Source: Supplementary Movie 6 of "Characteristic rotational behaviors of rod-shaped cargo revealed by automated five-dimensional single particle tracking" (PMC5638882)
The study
The authors use differential interference contrast (DIC) microscopy to follow the position and rotation of single transferrin-coated gold nanorods (40 × 80 nm in most experiments) on and in living A549 human lung cancer cells, and ask how the nanorods move during clathrin-mediated endocytosis and transport.

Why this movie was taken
It is one of several clips of the same nanorod, followed from its first appearance on the membrane; this one comes late in the recording (around 570 s). The cell is transfected with EYFP-tagged clathrin light chain. Single view, no panels: the microscope is toggled between DIC and epifluorescence. In DIC, nanorods are small bright, dark or half-bright/half-dark spots on grey, and their contrast depends on orientation; cell features are also visible. In fluorescence, bright spots report EYFP-clathrin; these frames are 5-frame rolling averages. The target nanorod lies just left of a cell feature of constant contrast; its position is not marked in the frames shown. No clock or scale bar is visible; the frame rate is not stated for this clip (32 frames per second for a related one).

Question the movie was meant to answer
At this point in the recording, is there EYFP-clathrin signal at the nanorod's position?

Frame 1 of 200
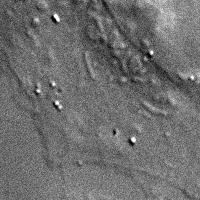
The living A549 lung cancer cell takes up iron-loaded transferrin through transferrin receptors, which adaptors such as AP2 gather into clathrin-coated pits. From other work, the coat assembles over tens of seconds, dynamin cuts the neck, and Hsc70 with auxilin strips the clathrin within seconds, leaving a bare vesicle for motors to carry. A transferrin-coated nanorod of 40 × 80 nm can bind several receptors and just about fit inside such a pit, though bulky cargo often slows the process. EYFP-clathrin light chain joins the coat, so a spot at the rod would suggest a pit or a vesicle still coated. Its absence would fit uncoating, but also a rod not yet captured.

At this late point DIC shows the flattened cell, with shallow ridges that are probably its margins and folds. A granular, organelle-rich strip runs along one side, and slender curved threads nearby are probably mitochondria. Several compact, strongly contrasted spots, some half bright and half dark, are candidate nanorods, but dense vesicles can look similar. The target is not marked, and I cannot single it out with confidence. DIC does not reveal clathrin, and one frame does not show motion, so whether the rod is still coated, or even internalised, remains open.

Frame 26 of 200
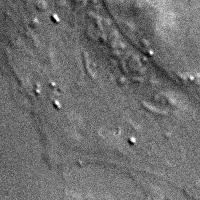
The target nanorod now gives itself away: it is turning while it stays essentially in place. Just beside a compact feature that keeps its half-bright, half-dark contrast, one spot reverses many times: dark at first, bright within a frame, dark again at frame 11, bright through most of 16 to 25 with a one-frame dark flip at 21, then almost lost in the background at 26. Because its neighbour holds steady, a focus change is unlikely.

The rod is therefore probably held by a loose or flexible attachment, driven by thermal motion and small movements of membrane or cytoskeleton. A few transferrin-receptor bonds at the surface could allow this, but so could a roomy vesicle tethered in the cytoplasm. A tightly wrapped coat, or many receptor bonds, should restrict it more. It edges toward the feature by less than its own spot width, which is wander rather than directed transport, and the thread-like organelles barely shift. Rotation alone cannot say whether clathrin is present; that needs the EYFP view.

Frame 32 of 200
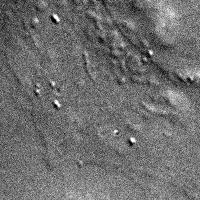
The target nanorod is still pivoting in place. Over these few frames it goes from faint and mixed to dark, shrinks to a small dark spot, then turns bright, half dark and bright again, while the feature beside it keeps its contrast and the rod's position barely changes. Its orientation therefore changes between successive frames. Yet each frame catches a fairly distinct state, whereas a rod this size tumbling freely in water would reorient in well under a millisecond and blur to an average. Its receptor bonds, or the membrane around it, are probably slowing the rotation without locking it. I see no sign of motor-driven transport.

The cell itself has not changed at the last frame, although noise rises everywhere and extra shading appears around the ridges: its organelles and compact bodies keep their places, so the DIC light is probably fading as the microscope starts to switch modes. The bright-to-dark switch of a spot at the cell margin belongs to that shading and cannot be read as rotation. Clathrin remains untested without the EYFP view.

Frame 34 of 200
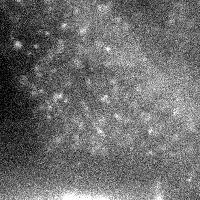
The cell's clathrin machinery is visible now that the view has switched to EYFP. Scattered compact spots are probably coated pits or vesicles, though some could be clathrin on endosomes or Golgi-derived carriers. They sit in a diffuse haze, probably from unassembled triskelia and out-of-focus coats. The intense signal along one edge probably comes from a thicker region or a neighbouring cell.

At the rod's last DIC position, beside the steady feature, I see no distinct EYFP-clathrin spot. The nearest ones are clearly separate, assuming the two views are aligned. The rod therefore probably lacks a substantial labelled coat, which fits its continued pivoting. It could be in an uncoated vesicle or still uncaptured at the surface; one noisy frame could also miss a weak coat.

The rod's fading just before the switch accompanies a general loss of DIC contrast as the fluorescence shading appears, so it is not evidence of rotation or departure.

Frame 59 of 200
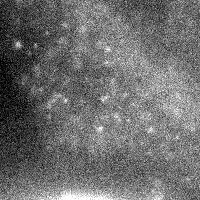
The cell's clathrin structures are mostly holding still. The brightest EYFP-clathrin spots keep their places throughout, as expected of coated pits anchored to the membrane and cortical actin, or of tethered endosomes. If this clip runs near the 32 frames per second of the related one, the interval is under a second, too short for most coats to assemble or disassemble.

One cluster near the dim side of the cell changes shape, from a compact spot to a loose arc beside a steadier one. Its members may be shifting or changing focus, but noise contributes. A small spot beside a steady one is clearer at the end, though it was faintly present earlier, so I would not call it a new pit. Many spots fade together in the last frame, which suggests focus or averaging rather than simultaneous uncoating.

I see no convincing new spot forming that would suggest clathrin being recruited to the rod, which modestly supports the earlier reading. The rod cannot be seen in this view, so that still depends on its DIC position and good alignment.

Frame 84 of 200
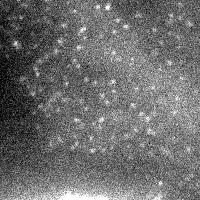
The focus sweeps across the cell's clathrin twice. First most EYFP-clathrin spots blur together, so that by frames 60 to 70 fewer than half of the roughly fifty seen before remain sharp; then, between about frames 71 and 80, about seventy small, similar spots come into view across the cell and hold their places. Coats take tens of seconds to assemble and would not vanish and nucleate in step over the whole cell, so the plane has almost certainly moved away and then onto a membrane, rather than the cell having lost and made pits.

The even scatter and uniform size suggest a sheet of plasma membrane, top or bottom, studded with pits. A curved row of spots near the dim side may follow a membrane fold or the cell margin. About three quarters of the spots seen before the blur reappear at the same places here, so most of those were probably the same pits in poorer focus. The few that stayed bright while the rest blurred are better candidates for clathrin at another depth, on endosomes or Golgi-derived carriers.

The rod's site, judged from its last DIC position, stays empty of a distinct spot both through the blur and in the sharp pit plane. That strengthens the case that it lacks a substantial labelled coat.

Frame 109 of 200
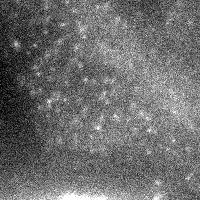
The cell's clathrin pits have probably not disassembled: the even sheet of EYFP-clathrin spots holds its pattern until about frame 97, then fades over the next dozen frames as the focal plane leaves that membrane. Uncoating takes seconds per vesicle, but each starts on its own schedule, so dozens of pits would not lose their coats together. Bleaching fits poorly too, because the diffuse haze persists and other spots sharpen as these dim, including a few in the middle of the cell and a loose arc near its dim side.

That arc lies close to the one seen before the pits appeared, so focus may be returning toward the earlier plane, where some spots could be endosomal or Golgi-derived clathrin; nothing here reports whether that plane is deeper or shallower. Pits in the cell's upper middle blur before those nearer the dim side, which suggests a tilted or curved membrane.

None of the spots that sharpen lies at the rod's site as last fixed in DIC; the nearest is about four spot widths away and was there before, so nothing here suggests clathrin recruitment to the rod.

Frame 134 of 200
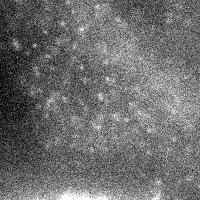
Most of the cell's clathrin spots stay put, and about four in five lie where the sharp sheet of pits had a spot, so many are probably those same pits seen less sharply. Two structures change shape and behave more like clusters or extended membranes than single pits. The loose arc near the dim side draws into a thin curved line around frames 126 to 130, then breaks up again. A mid-cell group goes from separate spots through a faint, curved form to a brighter, compact patch by about frame 125, while a neighbouring spot fades. The bright spot near the cell margin and many others keep their places, so the cell as a whole has not shifted sideways.

The two could be clathrin patches on a tubular or vacuolar endosome, or several vesicles jostling on the cytoskeleton within one blurred spot. Slow focus drift and noise could produce much the same effect, since the changes are small and partly reversible. The patch's brightening is therefore weak evidence for coat growth. The even sheet of pits does not return. The patch lies well away from the rod's site, which still carries no distinct spot.

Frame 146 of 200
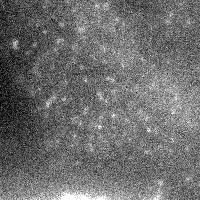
The cell's clathrin structures remain anchored, and the changes are small and local. Mid-cell, one bright EYFP-clathrin spot with a dimmer partner first weakens, then the two return as a pair of near-equal brightness at about frames 142 to 145. Two neighbouring pits or vesicles changing height relative to each other, or one elongated endosomal patch, could produce this; a single coat splitting is less likely, because the partner was already there. The loose arc near the dim side narrows into a short slanted streak and holds that form, which modestly favours an extended clathrin-bearing membrane or a row of vesicles over a chance cluster.

Nearer the cell margin, a faint curved line also shows between about frames 138 and 144, perhaps a membrane fold. Some spots in the upper cell fade while others sharpen, so slight focus drift probably contributes. I see no directed transport and no clear sign of coat assembly or loss. The rod's site still shows only diffuse signal, with the nearest clathrin spot three to four spot widths away.

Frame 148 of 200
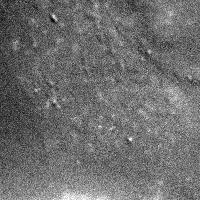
The cell itself has probably changed little over these two frames; its DIC structures are returning because the five-frame average now mixes EYFP with DIC. The membrane ridge across the upper cell and several compact, strongly contrasted bodies strengthen together from frame 147 to 148, while the EYFP-clathrin spots weaken in place. That fading is not uncoating, and the forked shape at the loose arc is probably a DIC structure laid over clathrin, not a remodelled coat.

The steady half-bright, half-dark feature that marks the target reappears, and beside it the nanorod emerges where it was left. The blend briefly shows rod and clathrin together: the nearest EYFP-clathrin spot is fading in place as the rod appears, and the two are separate objects about three spot widths apart. This is the most direct comparison so far, and it places clathrin near the rod but not on it. The rod's orientation cannot yet be read from blended contrast.

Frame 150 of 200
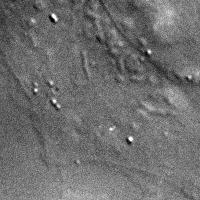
The cell's membrane and organelles hold still across this changeover. The ridge, the granular strip with its vesicle-like and curved organelles, and a thread-like body, probably a mitochondrion, all sharpen in place by frame 150. Since everything strengthens together as DIC dominates the average, rising spot contrast is not rotation. I see no directed transport.

Near the dim side, the forked shape resolves into two touching bright-and-dark bodies, while its other arm fades out with the EYFP signal. This supports the overlay reading and suggests that the clathrin streak lay beside these bodies rather than squarely on them. Mid-cell, the clathrin spot nearest the target fades as fluorescence should, while its neighbour stays and strengthens. That neighbour is the nanorod: it lies beside the steady feature, within a spot width or so of where it was before the EYFP view.

The rod therefore stayed at, or came back to, its site throughout, and the clathrin beside it is a separate structure. The case for a rod without a substantial coat is stronger, though a weak coat could still be missed.

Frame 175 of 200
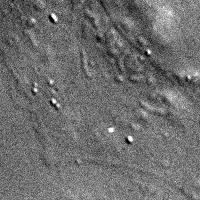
The target nanorod is still in place and still turning after the EYFP interval, so its attachment held it loosely throughout or at least returned it to the same site. The spot goes from mixed to bright by frame 154, nearly vanishes at 158, turns dark at 160, is bright from 163 to 165, dark and mixed around 168 to 170, then flips through mixed states to bright by 174, while the half-bright, half-dark feature beside it barely changes. The other compact bodies also keep their contrast, so they are probably dense organelles or firmly held rods. Compared with before the EYFP view the rod lies slightly farther from the feature, by less than its own spot width.

The rod is probably still on a few flexible transferrin-receptor bonds or in a roomy vesicle, with no visible motor transport. Its persistence makes the clathrin views on either side more relevant: the last one placed the nearest clathrin spot three to four spot widths away, too far to be this rod's coat.

From about frame 169 the noise rises and extra shading appears around the curved organelles and marginal folds, as it did beside each mode switch. This probably reflects dimmer light rather than movement of the cell, and it cannot explain the rod's isolated flicker.

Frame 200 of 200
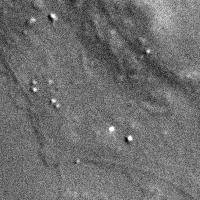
The target nanorod keeps turning at the same site to the end of the clip. It is bright at first, nearly vanishes at frame 178, is bright again from 179 to 181, dark from 183 to 187, bright from 190 to 192, mixed at 194, faint at 196 to 198 and bright at 200, while the half-bright, half-dark feature beside it barely changes. Some states last up to about five frames, but the rod goes back and forth rather than settling into one, so its hold is not clearly tightening. Flexible receptor bonds or a roomy, tethered vesicle still fit, and I see no motor-driven transport.

The granular organelles and thread-like mitochondrion lose definition together in the last few frames, so focus is probably drifting slightly rather than the organelles changing. The shading that had crossed the marginal folds at the start of the stretch clears by about frame 178.

On the movie's question, the rod's site showed no distinct clathrin spot in any plane that the EYFP view passed through, and the nearest spots were well separated from it. This favours an uncoated state. A weak coat could still be missed, and clathrin's absence alone cannot separate a stripped vesicle from a rod still uncaptured at the surface.

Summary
A549 cells take up transferrin by gathering its receptors into clathrin-coated pits, which pinch off and, from other work, are stripped by Hsc70 with GAK or auxilin as clathrin falls sharply (PMC12146748). Here the transferrin-coated nanorod pivots without going anywhere. Its DIC contrast flips repeatedly in frames 1–32 and 151–200 while the feature beside it stays constant. It wanders relative to that feature by about its own spot width or less, so I see no directed transport. Its hold is probably loose, through flexible receptor bonds or a roomy, tethered vesicle.

The EYFP view, about frames 34–145, shows mostly stationary clathrin structures. About fifty spots blur to some twenty by frames 60–70, about seventy pit-like spots sharpen at 71–80, and these fade at 97–109. This is almost certainly focus crossing a membrane, since coats do not assemble or disassemble in step across a cell. An arc near the dim side reshapes, partly through noise or drift. DIC returns by blending at frames 146–150. At 32 frames per second the clip would last about six seconds, too short to follow most coats from assembly to loss.

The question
No, not detectably: I see no distinct EYFP-clathrin spot at the nanorod's position in any plane the focus passes through. The DIC views on either side fix its place beside the steady feature, and the signal there never rises above that of random nearby sites. A coat half as bright as a typical spot should have stood out. The nearest strong spots stay three to four spot widths away, and the blend at frame 148 shows rod and clathrin as two separate objects. In an earlier clip of this field (Supplementary Movie 4) a bright EYFP spot sits right on the rod, so alignment and sensitivity are good enough to see a coat.

The movie by itself answers only partly, because a weak coat or unlabelled clathrin could escape it, and absence alone cannot separate an uncoated vesicle from a rod still at the surface. The other clips tip the balance. The rod carries clathrin in Movie 4, holds one orientation for several hundred frames before turning again in Movie 5, and travels away in Movie 7. If these clips follow in that order, a vesicle that has been cut off and has shed its coat is the likeliest reading here, but scission is inferred, not seen.

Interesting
1. The rod keeps turning while staying put, whereas other compact bodies hold their contrast. Its tether may limit translation more than rotation. I am confident of the behaviour, less so of its location. Angular and positional correlation, a surface quench or acid wash, dynamin inhibition, and actin or microtubule drugs could locate the rod and identify the tether.

2. Pit-like clathrin spots sharpen in one plane, and most spots seen earlier and later coincide with them, so much of the sparser set is probably the same pits in poorer focus. The few that stay bright when the pits blur may be endosomal or Golgi-derived clathrin. I am fairly sure of the focus change, unsure of the identities. Z-stacks or TIRF with AP2, EEA1 and a Golgi marker would test this.

3. The clathrin arc lies beside two touching DIC bodies and narrows to a streak by about frames 140–144. It could be a clathrin patch on a tubular or vacuolar endosome, or separate vesicles near unrelated organelles. My confidence is low. Simultaneous DIC and fluorescence, HRS labelling and correlative electron microscopy could decide.

